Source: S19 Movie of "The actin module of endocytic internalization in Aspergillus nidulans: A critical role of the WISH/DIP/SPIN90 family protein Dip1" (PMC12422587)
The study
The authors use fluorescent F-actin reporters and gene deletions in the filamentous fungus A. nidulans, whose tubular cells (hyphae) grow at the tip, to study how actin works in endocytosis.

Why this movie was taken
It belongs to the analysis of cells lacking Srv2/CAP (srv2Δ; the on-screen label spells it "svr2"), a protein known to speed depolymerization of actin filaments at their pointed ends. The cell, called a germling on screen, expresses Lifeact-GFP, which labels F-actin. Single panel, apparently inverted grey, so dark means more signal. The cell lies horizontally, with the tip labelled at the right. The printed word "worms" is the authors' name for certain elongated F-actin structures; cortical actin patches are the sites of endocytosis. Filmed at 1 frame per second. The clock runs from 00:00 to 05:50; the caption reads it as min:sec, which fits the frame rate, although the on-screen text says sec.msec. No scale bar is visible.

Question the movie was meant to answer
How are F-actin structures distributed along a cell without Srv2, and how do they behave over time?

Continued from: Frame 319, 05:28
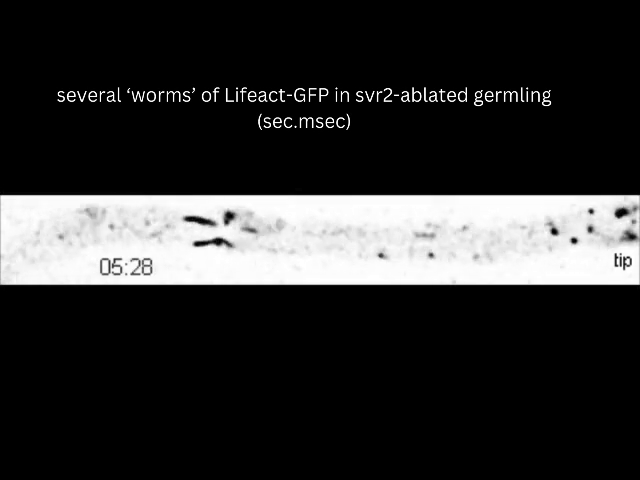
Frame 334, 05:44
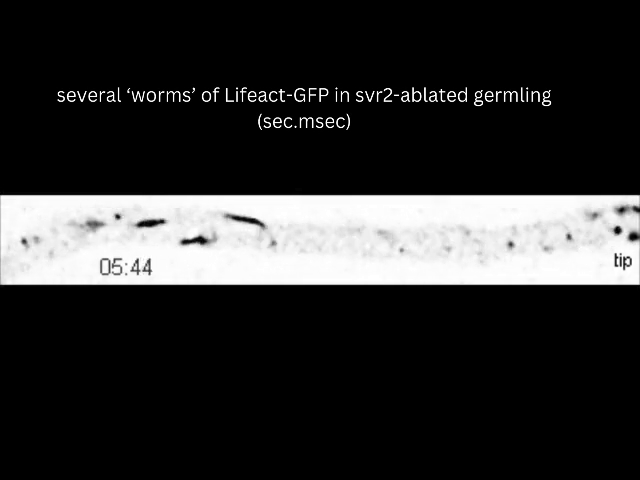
Joints between bundles again prove weak, and F-actin that seemed to be dispersing gives way to a new worm. The lower worm breaks at its kink by 05:30, so that bend was probably a joint between two bundles. Its pieces stay apart until 05:38, approach by 05:40 and are replaced at 05:44 by one worm with a thickened tipward end. This fits re-bundling of overlapping ends, though the tipward piece could instead have been lost.

The wedge-shaped clump spreads into a diffuse trail by 05:34 and shrinks to a spot by 05:38. A dense worm lies there at 05:40 and is longer at 05:44. Emergence within 2 s favours compaction of existing filaments or tilting into focus over new polymerization alone.

The upper rod creeps until 05:38, then slides quickly rearward while a patch behind the apex holds still until 05:40, again arguing against whole-cell drift. A cortical patch mid-cell is gone by 05:36, and the tip cluster persists, so endocytic actin still turns over.

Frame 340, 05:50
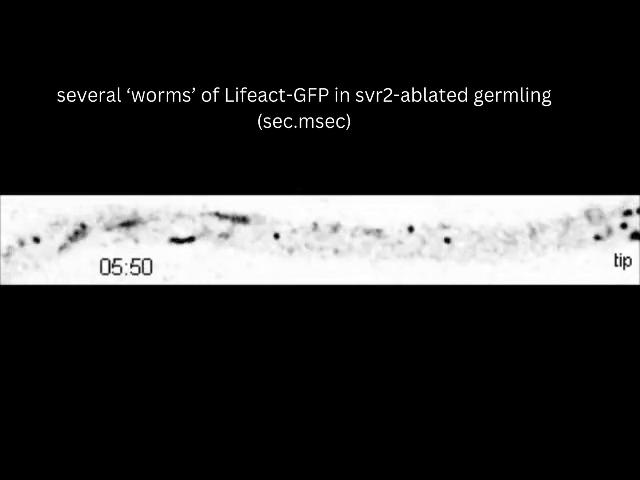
Worms keep reorganizing to the end of the movie. The rearmost F-actin condenses from haze into a dense, tailed bundle by 05:48 while moving away from the tip, then becomes clumpy by 05:50, consistent with bundling followed by splaying or severing, though focus and the stronger display contrast of these last images could contribute. The upper rod slides rearward until 05:46, then slows and thins. The lower worm loses its thickened tipward end as a separate fragment, which fades by 05:50, so its re-formed joint probably failed. The newest worm also slides rearward and becomes knobbly, while a patch beside it stays nearly fixed from 05:46, again arguing against whole-cell drift.

Mid-cell, one patch appears and vanishes within about 4 s, another strengthens in place, and the tip cluster persists. In this germling without Srv2, endocytic actin thus remains polarized and dynamic, alongside mobile worms that repeatedly join and break. Slowed pointed-end disassembly could prolong or thicken these bundles. It need not create them, because the study's wild-type hyphae also carry worms that move away from the tip.

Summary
In *A. nidulans*, endocytic patches assemble branched F-actin, and Srv2/CAP, from work in other systems, helps cofilin recycle it. In this srv2Δ germling, patches stay concentrated at the tip from 00:00 to 05:50 and still turn over; away from the tip, those followed for at least 6 s typically last about 10 s. One shifts inward at 01:18 and is gone by 01:20, consistent with internalization.

Thick, elongated worms coexist with the patches but last much longer. Some are continuous with the tip cluster (about 00:16, 01:18) and later separate (01:20–01:24), as if tip actin feeds them. Worms slide away from the tip while neighbouring patches stay put (01:00–01:18, 02:14–02:22), so whole-cell drift cannot explain their movement. One bundle condenses near the apex at about 01:50 and can be followed, changing length and partners, to mid-cell, where it fades at about 05:08. Worms join, break and rejoin (03:30–04:40); the largest breaks up at 04:52–04:56, and by 05:10 its rear part and a neighbouring worm form one bundle.

By 03:42 the region behind the apex is nearly worm-free; by 05:50 the main worms lie far back, while patches remain at the tip. F-actin is therefore reorganized and dismantled, not frozen.

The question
The movie answers this largely for one cell. Patches cluster at the tip and are sparser elsewhere, while worms lie behind the tip (00:00, 01:36), mid-cell (03:24, 04:40) and finally farther back (05:50). Patches turn over in place within seconds, whereas worms persist for up to minutes, move rearward, join, break and sometimes disappear.

It does not show which changes come from losing Srv2. The study's wild-type movies also contain worms moving away from the tip, so worms are not unique to the mutant; whether they last longer or are thicker here needs matched cells. Nor does the movie measure depolymerization: Lifeact cannot separate subunit loss from unbundling, new images come only every 2 s, and focus affects apparent lifetimes. In *A. nidulans*, Lifeact itself can slow cable dynamics (PMC4860496). The worms' origin in patches is suggested, not proven; a formin mutant in a companion movie keeps its patches but lacks worms, so patches alone do not suffice.

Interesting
1. Worms travel rearward past stationary patches. In fission yeast, formin-built cables flow away from the tips as they polymerize there (PMC2605553), but worms here keep moving after detaching, so motor pulling, cytoplasmic flow or treadmilling is needed too. I am confident of the movement, not its cause. Bleached marks would separate sliding from treadmilling; tracking worms in myosin mutants and alongside an organelle marker would test motors and flow.

2. Worms join end to end and part within seconds, and a worm that had faded to a strand by 01:54 probably sharpens again mid-cell by 03:16. Weak crosslinks between overlapping bundles could regroup F-actin without new assembly. My confidence in the repeated contacts is high, but moderate in physical joining. Fast volumetric imaging would exclude overlap, and tagged or depleted fimbrin would test crosslinking.

3. Patches stay polarized without Srv2, unlike in budding yeast, where its loss depolarizes patches and diminishes cables (PMC5014199). Other disassembly factors may suffice here. Worms near the tip become scarce after 03:42 although patches persist, so worm production may be episodic. Confidence in that is low from one cell. Longer, matched movies of many srv2Δ and wild-type cells, with an Arp2/3-patch marker and tagged formin SepA, would test this and the worms' origin; tropomyosin would not serve, since the study reports that worms lack it.

